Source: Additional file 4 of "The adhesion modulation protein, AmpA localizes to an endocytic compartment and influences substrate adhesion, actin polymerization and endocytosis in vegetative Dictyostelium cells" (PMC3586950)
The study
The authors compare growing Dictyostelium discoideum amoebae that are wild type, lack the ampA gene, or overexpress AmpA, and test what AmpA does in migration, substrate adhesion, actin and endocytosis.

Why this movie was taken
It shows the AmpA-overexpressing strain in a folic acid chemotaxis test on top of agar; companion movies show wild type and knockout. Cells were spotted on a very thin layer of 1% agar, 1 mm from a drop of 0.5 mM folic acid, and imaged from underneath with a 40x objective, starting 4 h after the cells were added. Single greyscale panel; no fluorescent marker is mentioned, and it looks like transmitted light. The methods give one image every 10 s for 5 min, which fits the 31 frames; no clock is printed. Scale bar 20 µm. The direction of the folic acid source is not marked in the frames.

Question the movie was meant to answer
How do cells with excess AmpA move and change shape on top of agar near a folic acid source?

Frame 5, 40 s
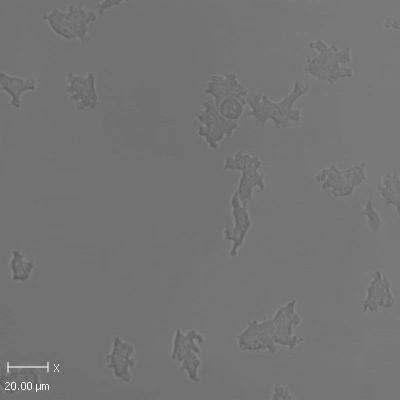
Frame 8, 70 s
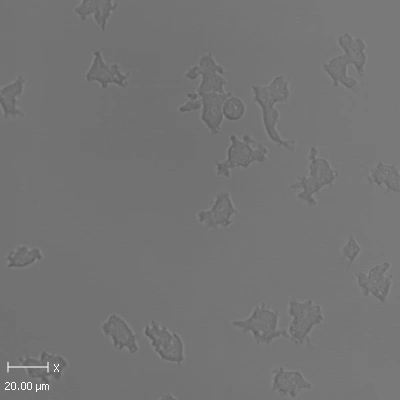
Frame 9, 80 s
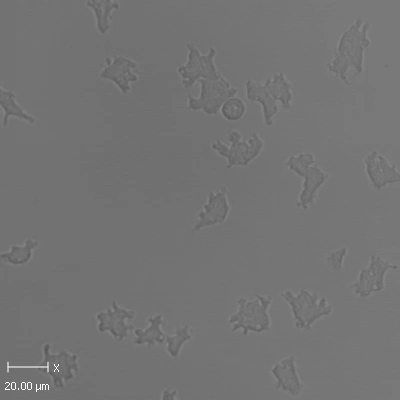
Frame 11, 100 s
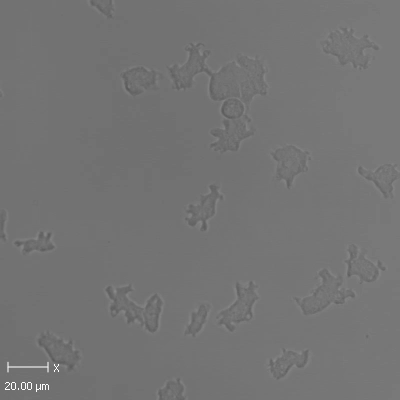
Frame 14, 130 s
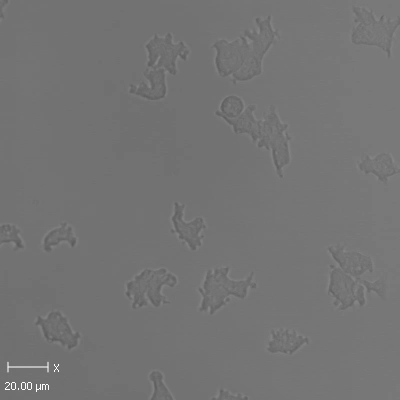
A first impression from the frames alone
A tiny motile body appears beside a large amoeba and may be a shed fragment. Seen: at 10 s only the large lobed cell is evident here. At 20 s a small, smooth, pale triangle lies against its side, and by 30 s it is separate. It then crawls on its own, against most neighbours, until 90 s, when it meets another large cell and its outline is lost. A body of similar size leaves that pair by a narrow neck at 130-140 s. Inference: it could be a piece torn off by opposed fronts (traction-driven fission) that stays motile, or a small cell uncovered from beneath the large one. The notes treat its later disappearance but not its first appearance. If fragments are shed, loose whole-cell grip with strong local pulling would have a new consequence.

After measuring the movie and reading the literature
Tiny amoeba was probably already there, not shed
The one very small crawling body that seems to break off a large amoeba at 20 s is matched by a pale body already outlined beside that amoeba in the first frame, so it is more likely a small neighbour briefly overlapped than a newly shed piece, though no nuclear marker proves it.

What cannot be tested comes first: there is no nuclear marker, no frame before 0 s, and only one event. The body could not be proved to be a whole cell.

A very small body in this field of AmpA-overexpressing amoebae was proposed to be torn from a large cell at about 20 s. The body is real: in 6 of 6 isolated frames (40-90 s) it covers 277-374 px, about a third of a typical object, and it crawls steadily.

Its first appearance at 20 s is not confirmed. The first reader began at 10 s; at 0 s a pale outlined body already lies on the same flank of the large cell. The bright gap between them is matched or exceeded by 1 of 70 comparison objects, and that one is itself two touching cells. The body at the right edge is seen separately, so it is not that neighbour. That the 0 s neighbour is the 20 s body is inferred.

Some measurements go against this reading. At 10 s the seam is no stronger than internal texture (6 of 56 objects reach it), and a strap touches the large cell at 0 s. Area does not decide: ten hand splits give the large cell 998-1236 px at 0 s against 1247 +/- 46 px later, no loss; but the undivided outline, 1438-1513 px, would allow one. The body's speed, about 48 um/min at the nominal interval, is above the published mean and unexplained.

The movie supplies a control. One other, larger cell became hard to tell from a neighbour in 3 of 3 encounters and re-emerged each time, with joined area below the sum of the parts. So disappearance and reappearance without birth does occur here, at least for that cell.

Crawling for 70 s also favours a nucleated cell: cut anucleate Dictyostelium pieces are reported to bleb without migrating (PMC4552846), and trail vesicles left during movement to folate stay put (PMC12887596). The nearest known case of tearing by crawling is cytofission of large multinucleate myosin-II-null cells (PMC5735089); no tearing is shown here, so nothing new remains.

Three other movies showed no similar event by eye, but small bodies could not be counted there, so no strain comparison is made. The figure for this experiment shows only whole cells. The best reading is a small neighbour briefly overlapped; a lobe already almost separated at 0 s remains possible.

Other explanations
(1) Lobe or small nucleated piece being pinched off, mostly separated at 0 s and released by 20-30 s: about 15%. For: strap at 0 s, weak 10 s seam, unsplit outline larger than the later cell. Against: bright gap at 0 s. Area cannot separate this from a neighbour. (2) Anucleate fragment, torn off as the reader proposed: about 4%. Against: outlined body already at 0 s; 70 s of crawling. (3) The 0 s neighbour and 20 s body are different objects: about 2%; an upper-right lobe at 20 s (x 382, y 158) weakly allows it. (4) Imaging artefact: under 1%; sharp, tracked over consecutive frames.

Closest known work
Nearest: PMC5735089 (opened), which describes traction-mediated cytofission (cytokinesis C): large multinucleate myosin-II-null cells on a substrate tear into pieces, each finally with one nucleus. Same: the idea of tearing by crawling. Different: strain, cell size, and no tearing is shown here. PMC2645504 (opened): model and review of cytofission by opposed fronts. PMC4552846 (opened): cut anucleate fragments bleb and, citing Swanson and Taylor, do not migrate. PMC12887596 (opened): migrasomes during movement to folate, with trail vesicles that stay stationary. PMC12824319 (opened): giant cells, context only. Left as new: nothing established.

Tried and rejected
Dark-threshold segmentation split cells and was replaced. One script returned nothing and was rerun. First seam null contaminated by scale-bar text; second used unequal window sizes; both superseded by matched windows, which weakened the 10 s result. Area conservation was rejected as decisive because it depends on the split. Size counts in S2, S3, S10 were swamped by specks. An earlier remark that re-emergence often ends in a thin contact was not counted and is withdrawn.

